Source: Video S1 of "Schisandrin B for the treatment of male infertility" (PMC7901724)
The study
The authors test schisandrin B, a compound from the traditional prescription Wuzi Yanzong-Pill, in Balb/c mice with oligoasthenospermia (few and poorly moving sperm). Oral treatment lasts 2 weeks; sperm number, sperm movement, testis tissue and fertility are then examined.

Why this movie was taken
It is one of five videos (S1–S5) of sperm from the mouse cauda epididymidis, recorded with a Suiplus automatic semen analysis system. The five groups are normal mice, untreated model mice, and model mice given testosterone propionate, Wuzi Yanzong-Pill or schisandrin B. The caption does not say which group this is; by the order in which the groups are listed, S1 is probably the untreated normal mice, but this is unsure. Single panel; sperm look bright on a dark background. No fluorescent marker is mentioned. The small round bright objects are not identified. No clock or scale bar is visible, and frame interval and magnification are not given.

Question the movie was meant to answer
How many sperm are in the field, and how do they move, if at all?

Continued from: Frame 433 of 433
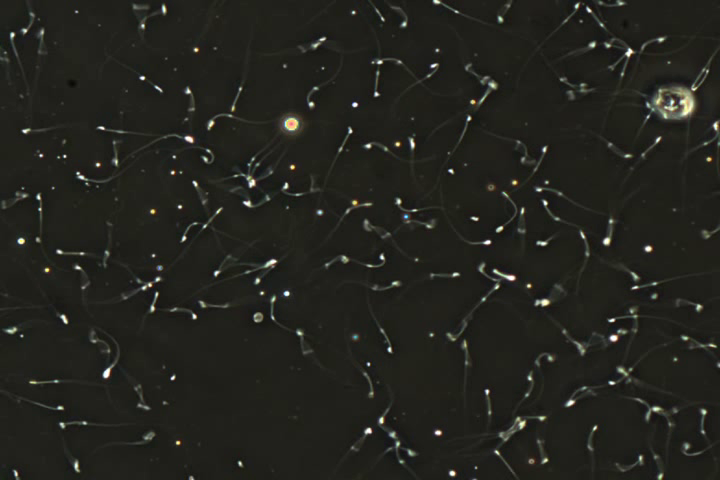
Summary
Cauda epididymal sperm propel themselves by bending flagella, as axonemal dynein uses ATP made by midpiece mitochondria and by glycolysis. That chemistry is known from other work; the movie shows only its mechanical result. About a hundred sperm fill the field at frame 1. By frame 55 most have changed place while the granular body has not, so they are swimming rather than drifting. Travel then depends on beat shape and on contact. Lone cells wavered forward with alternating bends (frame 195), and head-joined groups kept pace with them (frames 1–433), including pairs whose midpieces bowed apart into a ring (frames 103–121, 209–230). One bright-headed sperm swam clockwise circles throughout, about seven in all, each lasting roughly 50 to 70 frames. A star-shaped cluster swam until about frame 242, met a facing group and then stayed put. A few arched, curved or straight sperm kept their shape and were only swung or shifted, probably by neighbours. Neither number nor motility clearly declined by frame 433.

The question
The movie answers partly. Sperm are abundant: roughly 100 or more per field by eye (frames 1, 134, 195, 267, 433), though crossings, clusters and traffic across the edges prevent an exact count. Most are motile, and many swim progressively, alone or joined. A minority turn with little progress (the circling cell and a tightly hooked one that rotates nearly on the spot), and a few stay rigid throughout. Without a scale, frame interval or chamber depth, concentration and velocity cannot be given. Plentiful, motile sperm fit normal mice. Of the companion videos, S2 shows far fewer moving cells (roughly a fifth as many moving bright spots per field) and S4 fewer than half, while S3 and S5 are also crowded and active; their framing differs, so this comparison is rough. A successfully treated group could look like this one, and only labelled groups could test a treatment effect.

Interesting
Head-joined groups travel about as fast as typical single sperm, and pairs with mirrored bends do especially well (frames 103–121, 209–230, 419–433). Two facing one-sided beats may cancel each other's turning; in mouse sperm filmed elsewhere a head-joined trio progressed faster than a single cell (PMC4354980). The star-shaped group instead stalled when it met a facing pair (about frames 232–244), so opposing thrust, entanglement or anchorage may stop a group. Confidence is high that groups move, low on the cause. Track groups by size and tail alignment, and vary albumin, bicarbonate and coating of the glass.

The bright-headed sperm circled the same way from start to end, toward the inside of its bow, with near-stops early and at about frames 200–209. A stable one-sided beat in a cell that does not roll is likely; in mouse sperm, cells that do not roll swim in circles (PMC4354980). Calcium, uneven dynein activity or a flexed neck could add to it. Confidence is moderate, from one cell whose rolling cannot be resolved here. High-speed imaging of waveform and head orientation, with calcium imaging and varied chamber depth, would help.

Inert sperm look active when others cross them. The curved cell above the rod seemed to loop and hook (frames 164–200) only while swimmers overlapped it. Some inert cells were also displaced: the straight sperm beside the sphere was swung round from about frame 215 and slid sideways around frames 394–412. Automatic motility scores could count such cells as moving; confidence is high for the overlap, moderate for the cause of the shifts. Viability dye, non-stick coating, and ATP given to demembranated cells would separate adhesion, death and axonemal failure.

